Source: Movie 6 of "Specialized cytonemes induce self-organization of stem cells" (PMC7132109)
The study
The authors work with mouse embryonic stem cells, cultured as single cells, and ask how they interact with trophoblast stem cells and with beads carrying Wnt proteins. They knock out components of the Wnt pathway and compare the mutant cells with wild type.

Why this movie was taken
It is one of a set of live recordings of single cells, one per genotype, made to compare cell shape and the cell edge. This one shows LRP6 knock-out cells, which lack one of the Wnt co-receptors. The images are label-free phase images from 3D hologram tomography, shown in grayscale with the cell dark on a light background; there is no fluorescent marker. Single panel. The printed clock (min:s) runs from 00:00 to 03:52 over 117 frames, about 2 s apart. Scale bar 20 µm.

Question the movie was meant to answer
What do the shape and the edge of a cell without LRP6 look like, and how do they behave over a few minutes?

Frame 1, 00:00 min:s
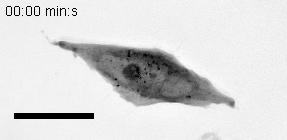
This is a single mouse embryonic stem cell spread on its substrate, so its edge faces no neighbour. Contrast here is optical phase delay, so dark means thicker or denser material. Normally, Wnt brings Frizzled together with LRP5 or LRP6, which stabilises β-catenin and supports self-renewal. A lone cell also probes its surroundings with actin-driven protrusions: flat lamellipodia, thin filopodia and longer signalling extensions. This cell lacks LRP6 but may still have LRP5, and the movie asks whether its shape and edge activity are altered.

At the start the cell is well attached and polarised along one axis, a spindle about 46 µm long with both ends drawn into tapered, dense tips that are probably adhesive. A faint thread continues beyond one tip; it could be a filopodium or a retraction fibre, and only its movement will tell. Along one flank a pale, thin sheet extends past the thicker body, consistent with a lamellipodium. The large dark round body is probably a nucleolus within a paler nucleus, and the compact dark granules are probably lipid droplets, though the finest central speckle may be phase-reconstruction noise. The pale oval nearer the other tip could be a vacuole or a nuclear lobe. One frame cannot show whether any edge is advancing.

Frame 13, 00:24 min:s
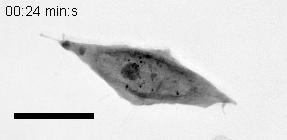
The cell stays anchored along its long axis but remodels its edge within seconds, so it can still extend and withdraw thin protrusions without LRP6. At one pole the original thread swings and shortens from about 3.5 to 1.5 µm, favouring a filopodium over a fixed retraction fibre. Beside it a second thread appears by 00:16 and reaches about 5 µm by 00:24. That is rapid for filopodial growth, probably by actin polymerisation at its tip, though a thread swinging into focus could exaggerate it. The dense tip beneath pulls back 1–2 µm, perhaps as myosin contracts or adhesion loosens. The opposite pole thins and sends out a short, curved filopodium.

The flanks probe too, but with much finer threads. Two very faint, straight threads 4–6 µm long stand out from the lower flank from about 00:04 and change angle, so they are probably single thin filopodia close to the limit of what this contrast can show. On the upper flank a small, pale shelf appears by 00:12 and persists, probably a local lamellipodium; the lower sheet barely advances. Inside, granules rearrange, one drifting steadily about 3 µm along the pale oval, away from the nearer pole, compatible with microtubule-based transport or cytoplasmic flow.

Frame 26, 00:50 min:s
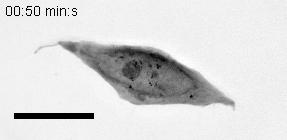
The cell keeps probing at its poles while its body holds its place, and it sorts its protrusions: one filopodium grows and others are lost. The long filopodium lengthens from about 5 to 7 µm, roughly 4 µm/min, a rate actin polymerisation can supply. From about 00:40 it bends and sweeps aside, so its outer part is probably not firmly attached. Its shorter neighbour has gone by 00:28, and the dense lumps at their base spread into a flatter wedge, perhaps as the tip thins. At the opposite pole the curved filopodium shrinks into the margin while the pole's tip extends slightly and hooks. The faint threads on the lower flank shorten and are barely visible by 00:50.

The upper-flank shelf rounds off into a narrow rim, so it was a brief local protrusion, without lasting advance. The drifting granule reverses at about 00:24 and runs 3–4 µm back toward the pole at about 0.13 µm/s. Two runs of similar length in opposite directions argue against steady one-way flow and suit transport on microtubules, where cargo carrying both kinesin and dynein commonly reverses (PMC10662051). It skirts an outline now seen around both dense round bodies, so the earlier pale oval is probably part of one large nucleus with two nucleoli.

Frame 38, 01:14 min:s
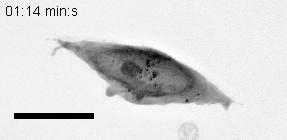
The cell, still anchored by its two poles, adds a different kind of edge activity: it probably blebs. On the lower flank the margin blurs at 00:58, and by 01:00 a smooth, round bulge about 2.5 µm across stands there. That speed and shape suit cytoplasm pushed out by pressure where membrane has lost its hold on the actin cortex; a particle settling on the edge is less likely but possible. Its outer edge then holds the same position to 01:14 while the flank fills in slightly beside it, so neither further growth nor retraction is yet seen. The sheet beside it has notched inward, perhaps through local contraction.

The poles keep replacing filopodia. The long one curls and shortens from about 7 to 3 µm while a fainter one emerges beside it from about 01:00. The opposite tip retreats about 1 µm, broadens into a small foot and extends a fine new filopodium by 01:12. The travelling granule's poleward run has ended; it drifts about 1.5 µm toward the edge. A clearer oval envelope strengthens the single-nucleus reading.

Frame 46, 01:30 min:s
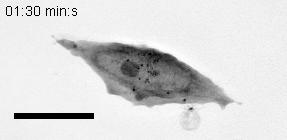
The cell is now taking protrusions back into its margin, by two different routes. At one pole the long, curled filopodium shifts about 3 µm from the tip toward the cell body while shrinking to a stub by 01:24, and it is gone by 01:28, leaving a dense spot. That slide, near 0.2–0.3 µm/s, is fast for ordinary retrograde actin flow, so myosin contraction or a folding filopodium base may contribute. Fine filopodia persist at both tips.

The lower-flank bulge merges with the edge: its outer point stays put while the notch beside it fills, leaving a blunt corner of thin sheet by 01:30. This weakens the earlier bleb reading in favour of a lamellipodial fold, though a bleb can also be absorbed this way. Small points form along the neighbouring edge, probably weak ruffling.

The formerly travelling granule stays nearly still, while those over the nucleus scatter. A spiky particle arrives from outside at about 2 µm/s, so it was not shed here, and its contact with the cell is unproven.

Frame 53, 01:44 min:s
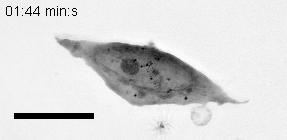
The cell tidies its margin: it loses broad corners and keeps one growing filopodium. On the lower flank, the corner nearer the retracted pole pulls in about 1.5 µm while the adjoining notch fills, leaving a smooth, gently convex sheet by 01:40. Cortical tension probably evens the edge between its two anchored poles. At the opposite pole, the filopodium lengthens about 2 µm, mostly between 01:34 and 01:40 (near 0.25 µm/s), then stalls; the pointed foot beneath shrinks mostly after that and sinks into the taper. The other tip holds its position while its fine filopodia shorten to short, blunt points.

On the upper flank, a pale, round knob about 1.5 µm across becomes clear by 01:40 and persists. It may be a small bleb or a ruffle seen edge-on.

Granules over the nucleus reshuffle too quickly to track singly. One near the lower flank moves about 1.5 µm toward the edge. The spiky particle separates from a pale, round body and jitters freely, so neither shows evidence of capture.

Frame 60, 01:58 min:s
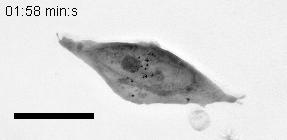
The cell renews its fine protrusions at both anchored poles and widens a small protrusion on its upper flank, still without net movement. At the pole that earlier retrieved its long filopodium, a thin one about 2 µm long is clear by 01:52 and then pivots sideways, away from the cell's long axis, while the tip beneath retreats a little over 1 µm. The lump at that pole's base smooths into the taper, probably as cortical tension redistributes material. At the opposite pole, the filopodium's outer end draws back about 1 µm, but its base thickens into a blunt, dense tip, so cytoplasm is probably filling it. A second short prong appears there at 01:58.

The upper-flank knob spreads from 01:52 into a low, ragged fringe about 5 µm wide, which favours an actin ruffle over a bleb.

Granules keep reshuffling between the nucleoli. The pale, round body jitters but stays near the lower flank, where a small point faces it from 01:54; a loose tether is possible but unproven.

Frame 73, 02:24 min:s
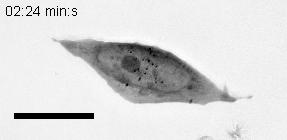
The cell swaps filopodia at both poles and again clears an old one by drawing it toward the body. At the pole with two prongs, the lower prong grows from about 2 to 5 µm by 02:12, near 0.2 µm/s, as actin polymerisation at its tip could do. It then stalls with a small knob at its end and shortens slightly. Its neighbour thickens, swings upright from 02:12 and slides back about 2–3 µm, leaving a dense wedge at its base. The same fate befell an earlier filopodium, so backward flow of the actin cortex, probably with myosin pulling, looks recurrent. At the other pole, the filopodium's end darkens as it shrinks to a dot by 02:06 and merges with the tip, so it may be folding over the cell as well as shortening. A separate one points outward by 02:08, and the dense lump spreads into a smooth taper.

The whole footprint also relaxes. It had broadened from about 387 to 409 µm² between 01:14 and 01:58, and is back to about 396 µm², with no lasting change in length; slow spreading and recoil could do this, though a focus shift may contribute. The upper-flank ruffle sinks back into the margin. One lower-flank granule probably moves about 3 µm to the nuclear edge; others gather briefly near the upper flank, then disperse.

The pale body drifts away while the small point facing it remains, which weakens the tether idea.

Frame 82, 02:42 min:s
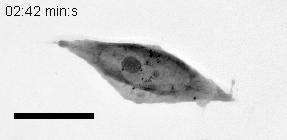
The cell swings its knob-ended filopodium through about 70° in 18 s while it shortens a little, from roughly 4.5 to 3.5 µm, so its shaft is free of the substrate and only its base is held. Free filopodia are known to rotate by twisting their actin shaft, in mouse embryonic stem cells too (PMC8960877). That could turn this one, as could cortical flow at its base or drift in the medium. Its older neighbour also stood upright before sliding back and now dissolves into the margin, so swinging up may commonly precede retrieval; the knobbed one has not yet withdrawn.

At the opposite pole, the taper retreats about 1 µm and rounds into a dense lump by 02:40, while a very faint, straight thread grows to 5–6 µm beyond it. The thread reaches well past the old tip, so it is probably a filopodium and not just a retraction fibre.

Thin protrusions arise on both flanks: a low upper shelf from about 02:32, and a pale lobe 2–3 µm wide growing where the small lower point stood. A hair-thin thread points outward from the lobe's tip from about 02:38, which suits a small lamellipodium carrying a filopodium better than a bleb. Granules crowd toward the upper flank by 02:30, then partly disperse.

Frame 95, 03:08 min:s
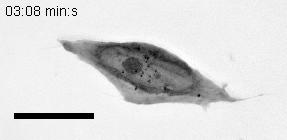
The cell retrieves one filopodium and extends two long ones, one from each pole. The upright, knob-ended filopodium slides back about 2 µm and shrinks from roughly 3.5 to 1.5 µm, supporting the idea that swinging up precedes retrieval. From the tip below, a new thread reaches about 5 µm by 02:50 and 8 µm by 03:00, then stalls and tilts upward. Its start, above 0.5 µm/s, outpaces typical filopodial actin polymerisation, so the thread may also be unfolding or swinging into focus.

At the opposite pole, the very faint thread is just as long: it reaches about 8 µm by 02:50. Around 03:04 it points slightly upward, and by 03:08 a thread leaves the pole's lower side instead. If it is the same filopodium, it has begun to swing and its base to slide. The dense lump beneath hardly moves, less than about 0.5 µm, but loses its lower corner and becomes a pointed wedge, probably by local contraction as much as by new protrusion.

The upper shelf is absorbed into a smooth margin, while the lower sheet builds a thin, sharper corner. The other lower lobe becomes pointed, in keeping with a thin actin protrusion. Granules leave the upper flank for the region between the nucleoli.

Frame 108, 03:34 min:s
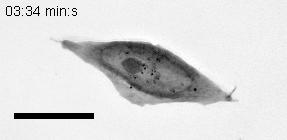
The cell clears both long filopodia, swinging each one as it goes. At one pole the thread swings up while falling from about 8 to 3 µm, at roughly 0.2 µm/s, and ends as a stiff, upright stub, while the tip beneath retreats about 2 µm and condenses into a dense knob. Actin disassembly with rearward cortical flow probably drives this, though tilting out of focus could exaggerate the shortening. The older knob-ended filopodium is absorbed by about 03:20, and a short new one points outward by 03:34, so exploration resumes from the same site.

At the opposite pole, the very faint thread sweeps through about a right angle, from pointing ahead of the tip to standing out from the lower flank. Its base slides 4–5 µm along the margin toward the body by 03:28, and it is lost by about 03:32. Base sliding here again fits rearward flow of the cortex, although its faintness makes its identity only probable. The wedge rounds up by 03:26 and retreats about 0.5 µm, then a new filopodium reaches about 3 µm, mostly after 03:30.

The upper flank raises a small, short-lived ruffle from 03:16. The pointed lower lobe sinks into the margin, though a hair-thin thread still stands there until 03:28. Granules reshuffle over the nucleus; the isolated one beside it moves about 1.5 µm inward.

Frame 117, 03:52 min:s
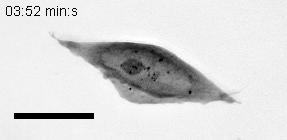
The cell ends the recording still probing, and it breaks its own pattern: the upright filopodium is not retrieved this time. The stub shortens slightly until 03:40, then swings outward and thins into a faint, kinked thread about 5 µm long. Meanwhile the short new filopodium beside the dense knob broadens into a pointed wedge, probably as cytoplasm fills it, and the pole advances nearly 1 µm. So swinging up does not always lead to withdrawal. At the other pole, the blunt knob tapers and advances about 0.5 µm, and its filopodium tilts up and looks forked, probably as contraction gives way to local protrusion.

On the lower flank, the sheet's corner rounds off, but a ragged ruffle rises from 03:46 where sheet meets body. Granules spread from one side across the larger nucleolus, which suggests they lie above or below the nucleus, not inside it.

Over nearly four minutes, this LRP6-deficient cell keeps its spindle shape and position with constantly renewed filopodia and small ruffles. Whether that differs from wild type needs the companion recordings.

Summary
A lone cell under tension between two anchored ends can hold its shape while actin keeps remodelling its edge. This LRP6 knock-out stem cell does that: it stays a spindle about 46 µm long, without net movement, from 00:00 to 03:52. Filopodia form and disappear mainly at the poles, probably through actin polymerisation balanced by disassembly and rearward cortical flow. One reaches about 7 µm by 00:50 and is gone by 01:28. Later each pole extends one of about 8 µm (02:50 and 03:00). One of these shortens, then points outward again by 03:52; the other, very faint, probably swings round to the flank and is lost by about 03:32. Finer threads of 4–6 µm also stand out from the lower flank near the start (00:04–00:24). The dense pole tips retreat and re-extend by about 0.5–2 µm. A thin sheet along the lower flank persists, and small lobes and ruffles come and go on both flanks, including a bulge at 01:00–01:30 and an upper fringe near 01:58. The footprint broadens by about 6% to 01:58 and recovers by 02:42. Inside, one granule runs about 3 µm away from a pole, reverses at 00:24 and returns by 00:50, while others reshuffle over a large nucleus that probably contains two nucleoli.

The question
The movie answers this partly. It clearly shows one LRP6-deficient cell as a stable spindle with tapered, anchored poles, smooth flanks and a thin lower sheet (00:00 and 03:52). Its edge is active: short, changing filopodia at the poles (01:14, 01:58, 02:42), very fine threads on the lower flank, and brief flank ruffles (01:58, 03:52). LRP6 is therefore not required, in this cell, for attachment, spreading or making thin protrusions. This movie alone cannot show whether their number, length or lifetime is altered. The wild-type cell in the companion recording draws its ends into much longer processes, roughly 14–18 µm, but that is one cell against one. Related work reports shorter signalling protrusions and a reduced rate of forming them in embryonic stem cells lacking LRP6 (PMC8177892), which agrees in direction. Nor does this movie test Wnt capture: the passing bodies show no evidence of being held.

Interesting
First, several filopodia swing or curl, then slide back into the margin (01:14–01:28, 02:24–03:20), and one faint thread sweeps about 90° while its base slides 4–5 µm (03:02–03:28). Twisting of the actin shaft, known to rotate filopodia in mouse embryonic stem cells (PMC8960877), or cortical flow at the base could precede retrieval, but the stub at 03:52 breaks the pattern. Confidence is moderate for the sequence and low for the cause. Image actin and myosin in 3D, then inhibit myosin II.

Second, the pole tips alternate between dense, rounded lumps and flatter, pointed wedges (02:40–03:08, 03:34–03:52), though only some of these changes move the tip by more than 0.5 µm. This could reflect switching between local contraction and protrusion. Confidence is low to moderate; paxillin and myosin reporters with traction force measurements would test it.

Third, granules over the nucleus gather and scatter within seconds, and one near the pole makes two opposite runs of about 3 µm at about 0.13 µm/s before 00:50. Reversal suits cargo carried by opposing microtubule motors better than steady flow. They may be lipid droplets or vesicles. Confidence is low, as some central speckle may be reconstruction noise. Lipid and lysosome dyes would identify them, and nocodazole would test microtubule dependence.

